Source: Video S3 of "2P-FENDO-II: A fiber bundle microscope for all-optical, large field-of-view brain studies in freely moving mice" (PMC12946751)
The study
The authors build a head-mounted two-photon microscope in which a flexible fiber bundle and a miniature objective carry light to and from the brain. They use it for calcium imaging and optogenetic stimulation of neurons in freely moving mice.

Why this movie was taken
The objective's position over the cranial window is hard to adjust once its base plate is cemented, so the authors tried sliding the fiber by hand within its casing, with the mouse head-fixed. The right panel is the circular two-photon view (about 480 µm across) of Purkinje cells in the cerebellar cortex of a wild-type C57BL/6J mouse. Viral jGCaMP7s, a calcium sensor, is shown in grey and brightens when calcium rises. The left panel is an animated drawing of the mouse, fiber, objective and brain, with cells in green; its pink plane appears to mark the imaged plane. Some sections are labelled "Freely Moving". Scale bar 125 µm. Frame interval and playback speed are not stated for this movie.

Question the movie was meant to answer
Does moving the fiber by hand change what is in focus, and what structures and activity are seen before and after?

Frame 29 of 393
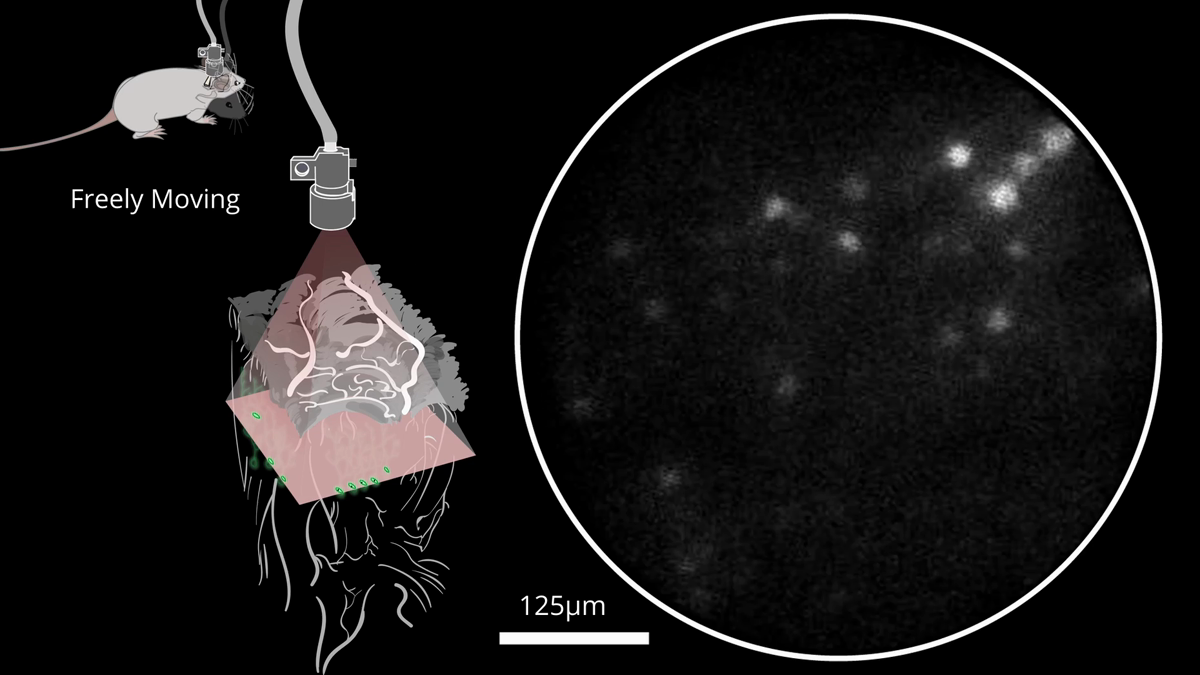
The imaged tissue is the mouse cerebellar cortex, where Purkinje cell bodies form a single layer beneath the molecular layer. Each cell sends a flat, fan-shaped dendritic tree up into that layer and an axon down to the cerebellar or vestibular nuclei. From other work, parallel fibers modulate the cell's rapid simple spikes, while its climbing fiber triggers complex spikes that flood the dendrites with calcium. jGCaMP7s reports calcium, but its slow decay blurs fast simple-spike trains, and somatic signals are harder to tie to single spikes than dendritic ones. Because the somata form a thin, curved sheet with dendrites above, a small change in focal depth should swap which compartment is sampled; sliding the fiber will test this.

In this section, labelled "Freely Moving", the plane probably lies at or near the soma layer, as the drawing also suggests. jGCaMP7s marks scattered round profiles, roughly 15–20 µm across, matching Purkinje somata, with a short row near one edge and no clear dendritic bands. The sparseness could reflect patchy viral expression or a flat plane cutting a curved layer. Brighter cells may hold more calcium, express more sensor or sit closer to focus; one frame cannot separate these or show activity.

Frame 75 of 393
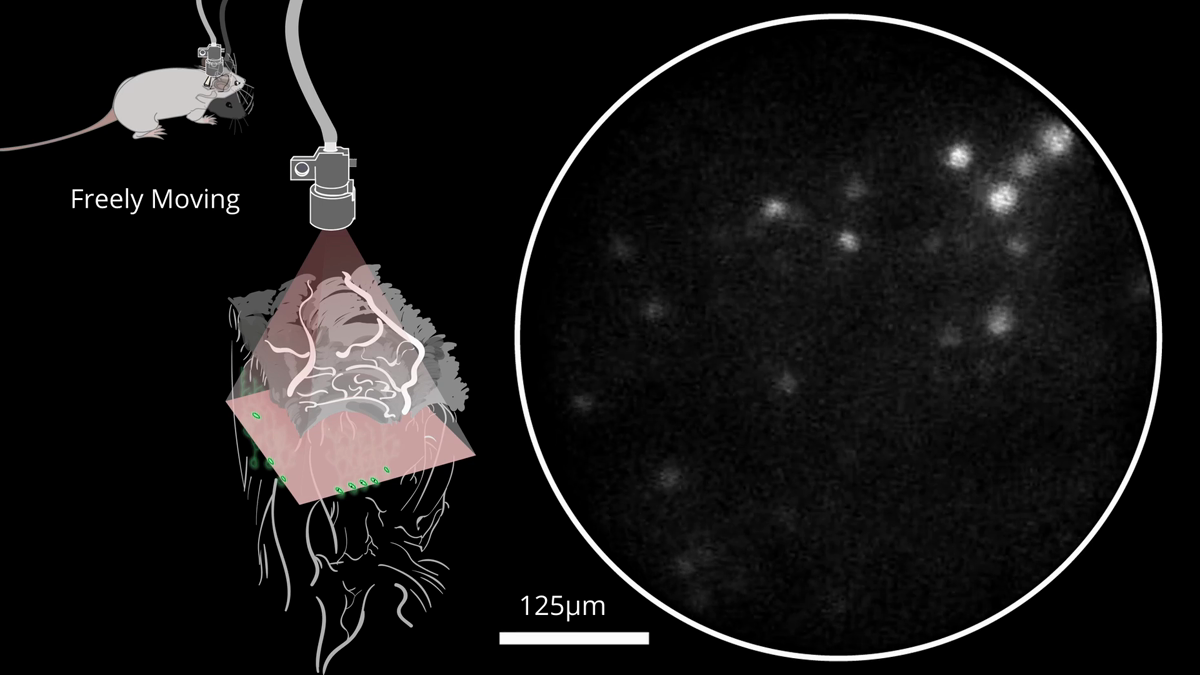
Purkinje dendrites just out of focus, and some of the somata near them, appear to undergo a modest, local rise and fall in calcium while the somatic plane holds. Elongated, oblique streaks up to about 100 µm long appear beside the short row of somata from about frame 38, stay raised to about frame 64 and clear by about frame 73. Over the same period the brightest soma of the row gains roughly 20% by about frame 60, then loses part of it, and its neighbours gain less. A faint streak at the opposite edge brightens briefly around frames 57–64. Cells farther from the row drift by 10–20% or less.

The streaks' length and common direction suggest jGCaMP7s in dendrites passing close to the plane rather than diffuse haze. Climbing-fiber input, which in other studies often activates neighbouring Purkinje cells together, could raise calcium there, as could changes in simple-spike firing; the frames cannot tell these apart. The tissue also jitters by up to about 5 µm, mostly along one axis, as might be expected in a moving animal, but returns to the same position, so a lasting shift in depth is unlikely. The persistent pattern of cells suggests that steady brightness differences partly reflect sensor expression and depth, not just activity.

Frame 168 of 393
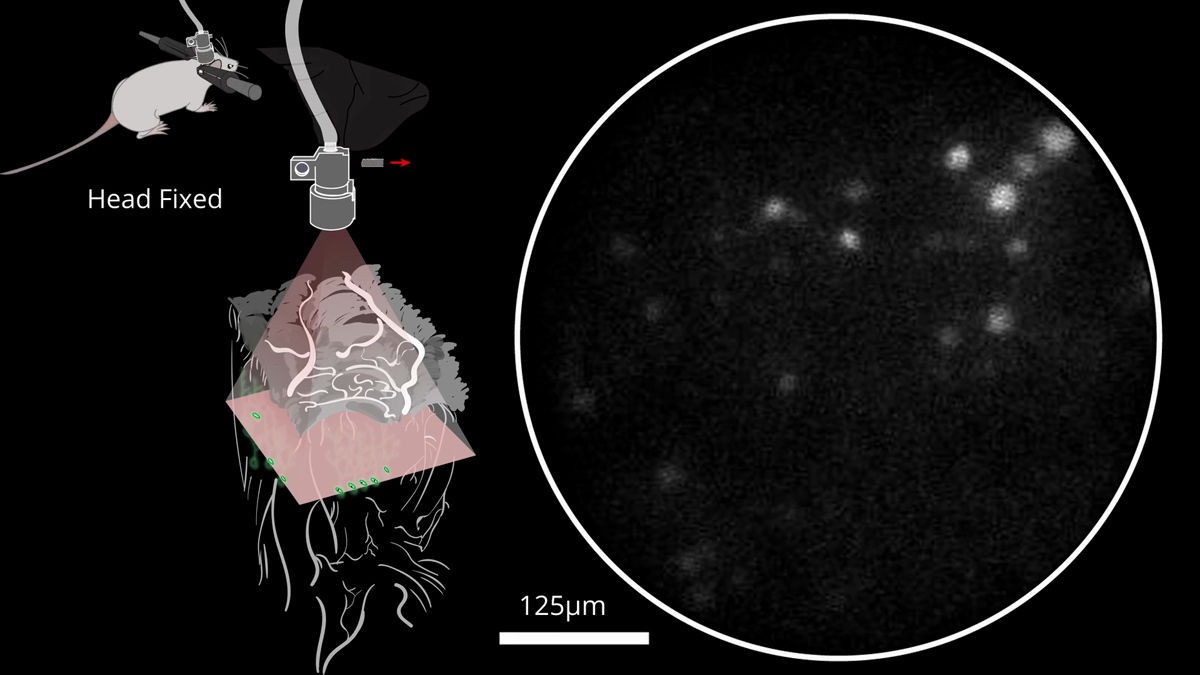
The Purkinje somata stay in focus while calcium in two cells of the bright row probably continues to ebb. Between frames 76 and 88, jGCaMP7s in these two somata falls to about 15–20% below its starting level, while several other somata hold theirs, so bleaching or a field-wide change in light is unlikely to explain it. The neighbouring dendritic streaks stay faint.

The recording then stops: from frame 89, as the label changes to "Head Fixed", the same single image is held without change. The drawing shows a small part, probably the set screw holding the fiber, being withdrawn and a hand arriving, but no tissue is being sampled meanwhile. The held image is the last moment of the freely moving recording, so it cannot show whether head fixation or release of the fiber altered firing or focus.

In other recordings, Purkinje cells fire simple spikes tonically at tens per second (about 50 Hz in awake mice, PMC6107665), which this slow sensor would blend into a near-constant level. The somata do at least give a reference view for the fiber's movement.

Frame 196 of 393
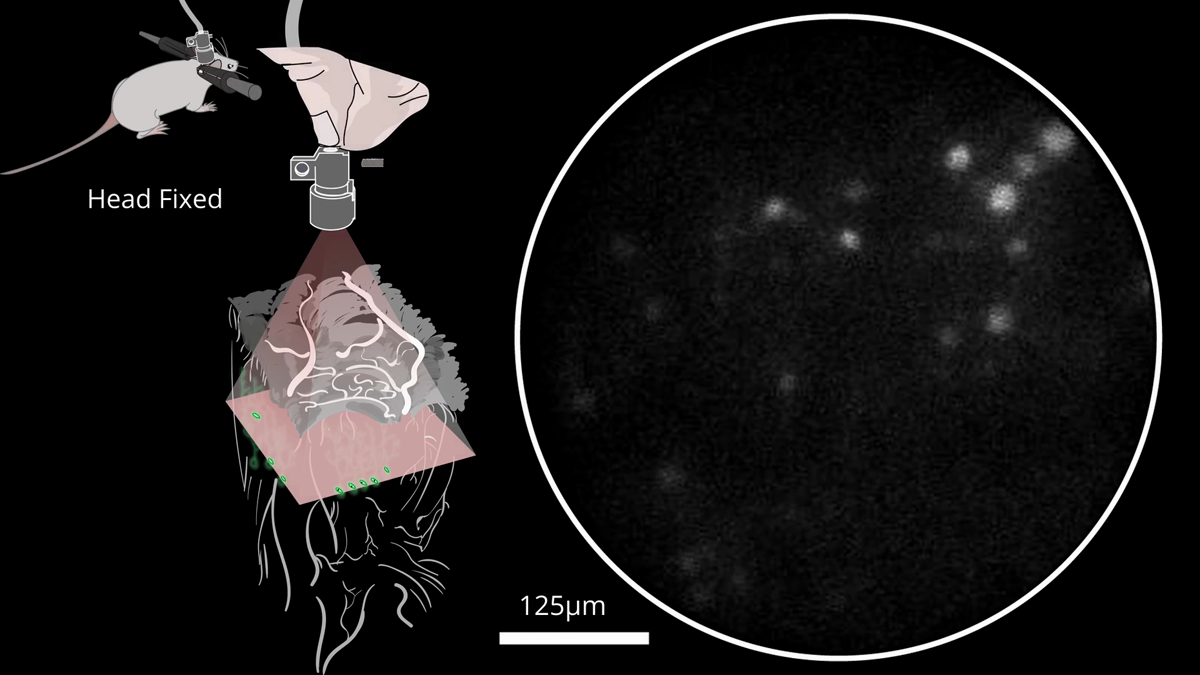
No Purkinje activity can be read here, because the view is still the held image of the soma layer until frame 193, while the drawn hand closes on the fiber. The unchanged places, sizes and brightness of the somata are therefore not evidence that calcium or the sampled depth stayed steady under head fixation, and the absence of a shared brightening says nothing about climbing-fiber input.

From frame 194 a second image begins to blend in uniformly. By frame 196 it makes up about 15% of the view, and the somata have dimmed together by about the same fraction without moving or blurring. A real rise in focus should blur somata as it dims them, and curvature of the layer would make some go before others, so this joint fading reflects the blend rather than a fall in calcium. The drawn plane has barely begun to move. What lies at the new depth is only just emerging, as faint narrow streaks crossing the field.

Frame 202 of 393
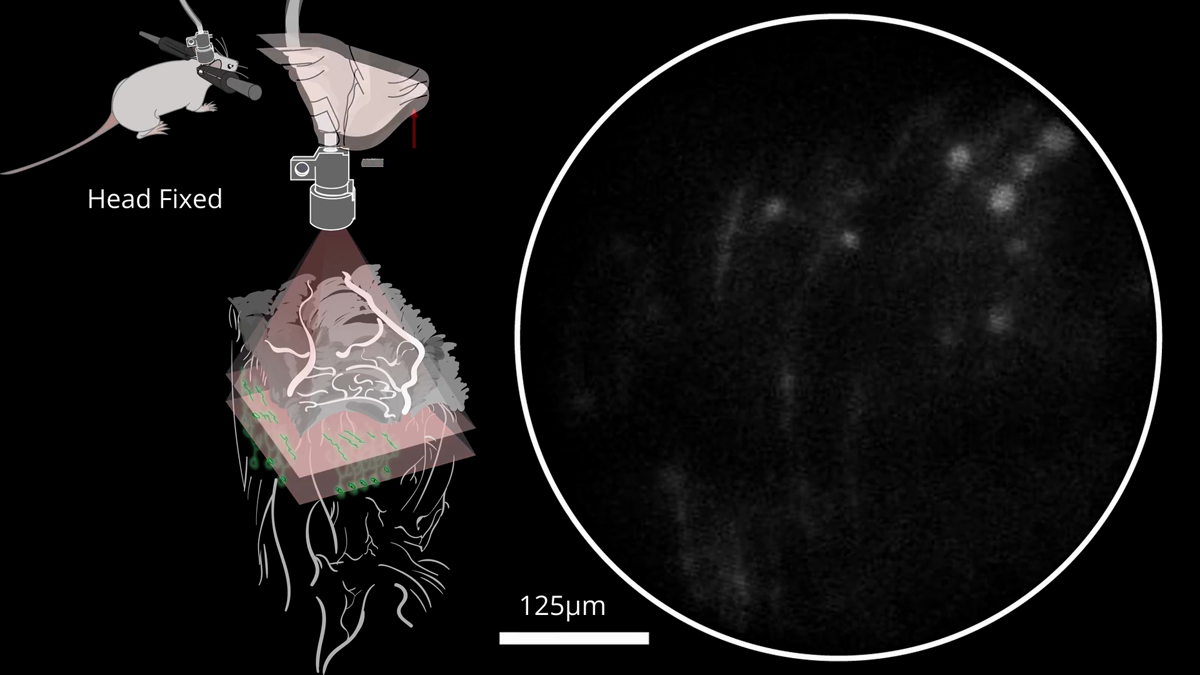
The view is changing from Purkinje cell bodies to their dendrites, as expected if focus has been raised into the molecular layer. The streaks strengthen through frame 202 while every soma dims in proportion. The clearest streak, near a soma in the upper part of the field, is roughly 110 µm long and about 10 µm wide, and several others run nearly parallel to it. Purkinje trees are flat and aligned parasagittally, so a plane cutting across them should show such narrow bands, probably marking the local parasagittal direction.

The drawing shows the fiber pulled upward and the plane becoming shallower, but the tissue is not being imaged during the pull. Each frame is a weighted sum of two fixed images, about half of each by frame 202, and the somata fade in place without blurring. This is a dissolve between two views, so somata and dendrites that appear together do not share one depth, and the changing jGCaMP7s signal cannot be read as calcium activity or as the speed of refocusing.

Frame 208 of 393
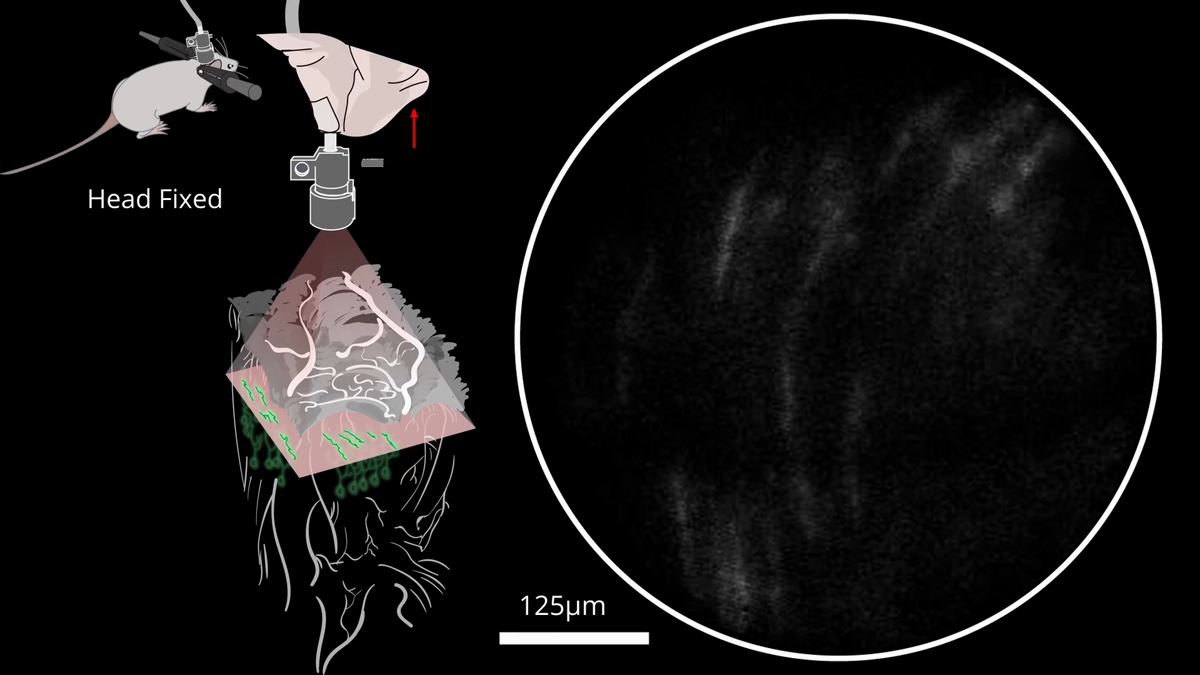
The sampled compartment is now mainly the Purkinje cells' dendrites, with the plane apparently within the molecular layer. At frame 208 the dissolve is about 85% complete: the compact bright spots still visible near the former soma row are the last of the soma image. The narrow bands that replace the somata are mostly about 60–130 µm long, as expected when flat dendritic trees are cut across; mouse Purkinje arbors average 143 ± 31 µm wide (PMC11999696). One curved central line runs close to 300 µm, too long for a typical tree, so it is probably at least two trees end to end. The absence of round somata in the dendritic view fits a shift upward of more than one cell-body diameter. The strengthening of the bands belongs to the dissolve and is not a calcium rise.

Several bands lie where the bright row of somata was, so they may belong to those cells or close neighbours. Others fill the lower field, where few somata were visible; those cells' bodies may have lain off the earlier plane in the curved layer. The bands run nearly parallel through most of the field but tilt toward the former soma row, perhaps following the folium's curvature.

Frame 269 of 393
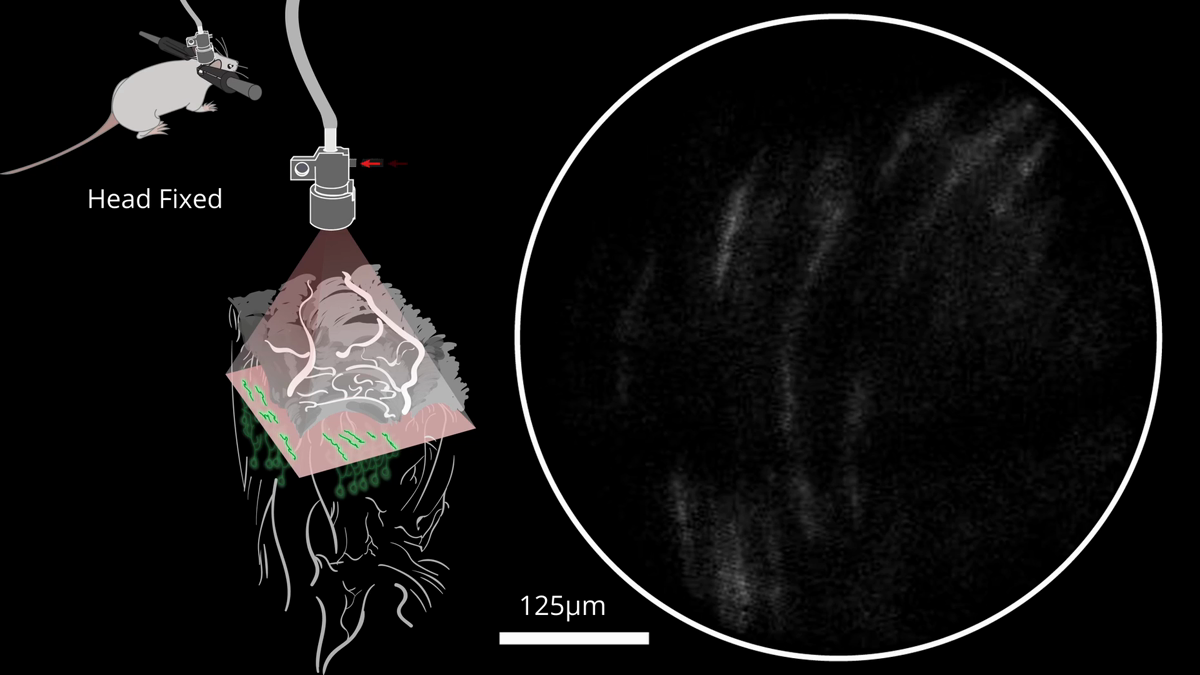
The Purkinje dendrites are shown but not followed over time here. The dissolve finishes by about frame 212, the last traces of the somata vanish, and one dendritic image is then held unchanged through frame 269 while the drawn hand lets go and the screw slides back in. The bands' fixed position, length and brightness therefore say nothing about whether the sampled depth was stable when the fiber was released, or whether calcium was quiet.

The still does show the layout of the trees: a bright band in the upper field, a long curved line through the centre, a cluster in the lower field and several oblique bands by the former soma row. All appear at one moment, so their brightness mixes calcium, sensor expression and distance from focus. In other recordings, dendritic calcium transients attributed to climbing-fiber input occur about once per second per Purkinje cell and are most often shared between near neighbours (PMC3411825). Such an event should brighten a whole band, or several adjacent ones, but only a moving record could reveal it.

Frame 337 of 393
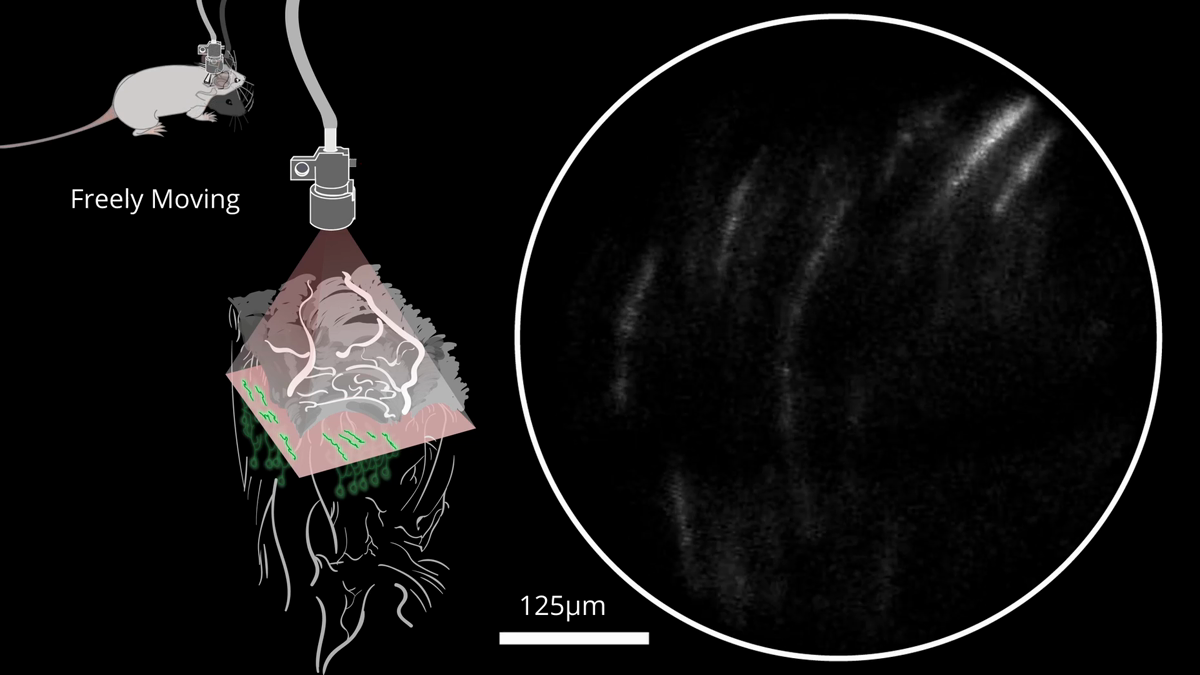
Several Purkinje dendritic trees are strongly lit as live imaging resumes at frame 337, now labelled "Freely Moving". Two adjacent bands near the former soma row and one band far across the field stand out in jGCaMP7s, while the lower cluster is weaker. Brightness along most of each band, shared by neighbours, fits calcium from climbing-fiber input, which in other recordings often reaches neighbouring trees together (PMC3411825); parallel-fiber calcium is thought unlikely to spread through the whole tree (PMC7581426).

This is not a measured rise, however. The single dendritic image was held unchanged until frame 336, even while the drawn mouse was released, and frame 337 differs from it far more than successive live frames differ from each other. The change is a cut between separate moments, so the onset of these signals was not seen, and neither release from head fixation nor movement can be called their cause. The bands do keep the same places and tilts in both views, so the two images sample the same trees at nearly the same depth.

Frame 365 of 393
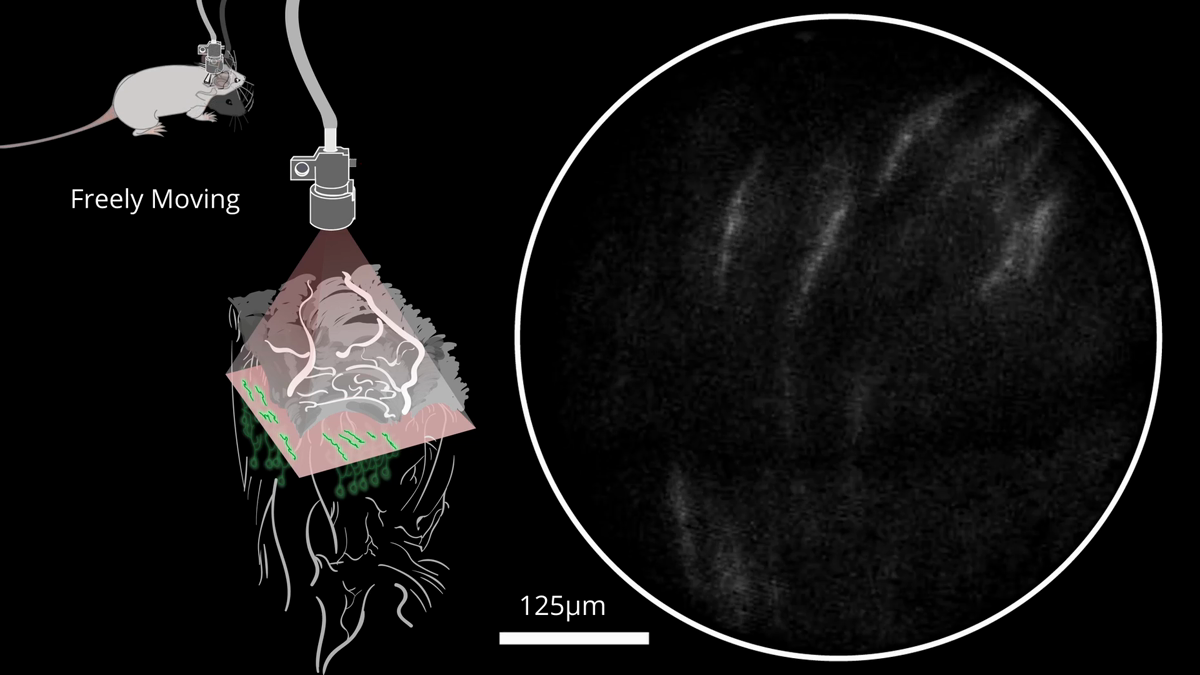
Individual Purkinje dendritic trees are now probably raising and clearing calcium at different times, while the plane through them stays largely the same. The brightest band near the former soma row holds high, peaks at frame 346 and falls to about a quarter of that peak by 360. The band far across the field stays bright through 355, then drops to near background by 358. The band beside the brightest one, toward the field's middle, stays faint until it more than doubles at 356, and is still strong at 360. An edge band brightens abruptly at 362 and remains strong at 365.

One event is shared. At frame 346 most bands brighten by about 1.4- to 3-fold and largely subside by the next frame, yet the far band and the spaces between bands barely change, so altered light delivery alone is unlikely. Co-activation of many trees by climbing fibers fits; in other work this becomes commoner during locomotion (PMC3411825). The quick return is brief for such a slow sensor unless frames are well separated, so a small depth movement remains possible.

The central line lights along its whole length around 354, but mainly in its upper stretch at 346 and 365. Filling along each band fits complex spikes, though electrical recording would be needed to confirm them. The haze rising from 363 makes frame 365's dimmer changes less certain.

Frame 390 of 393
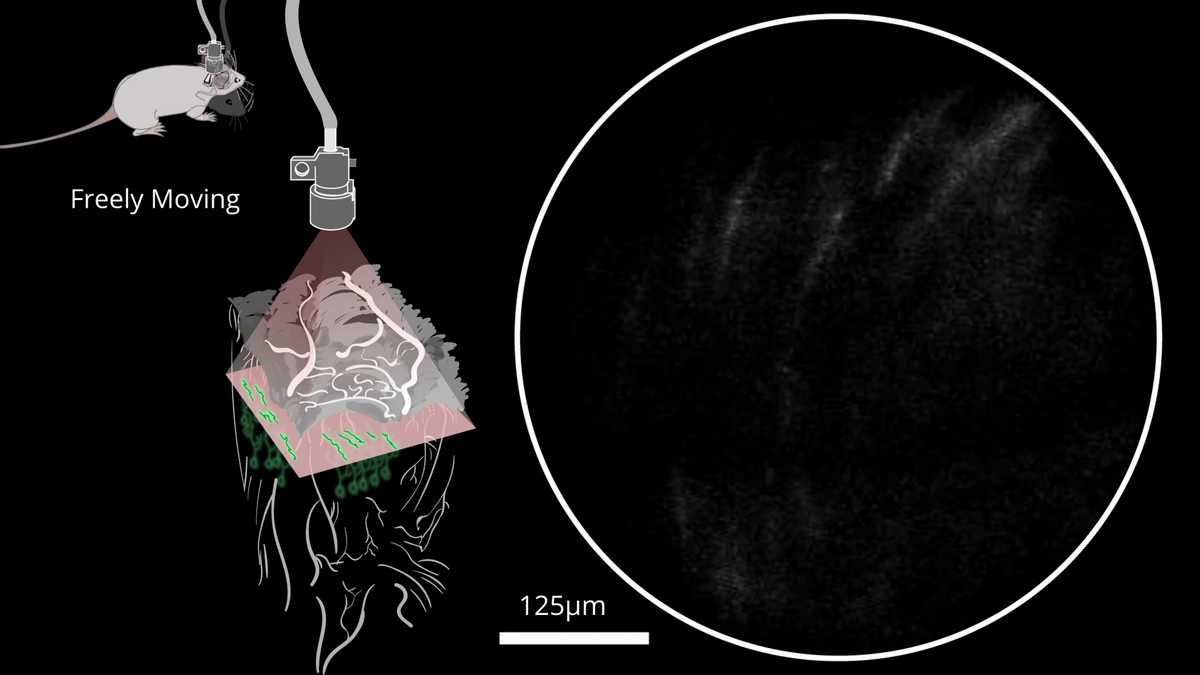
Individual Purkinje dendrites continue to raise and clear calcium on their own schedules, but shared brightness changes now overlie them. The largest comes at frame 366, when a haze spreads over the whole field, including tissue without bands, and then recedes. Because quiet areas change too, movement, out-of-focus fluorescence or altered light may explain much of it. Smaller shared highs follow at 377 and 386, with lows at 373, 382 and 390; synchronous climbing-fiber input could contribute.

Comparing frames with similar overall brightness is safer. The edge band falls to less than half between 365 and 386, while the long diagonal band beside it is about half as bright again at 386, then weakens by 390. These opposite changes fit calcium events in separate trees, probably complex spikes, though local depth shifts remain possible. The central line's lower stretch joins its upper part at 367 and 386 but is faint at 382. The line measures close to 300 µm, about twice the average mouse Purkinje arbor (143 ± 31 µm, PMC11999696), so it is probably two trees end to end.

Frame 380 is the very image that was held through the earlier "Head Fixed" dendritic section, so that still came from this recording and was not a separate view under head fixation. The recurring bands show that the plane remains dendritic.

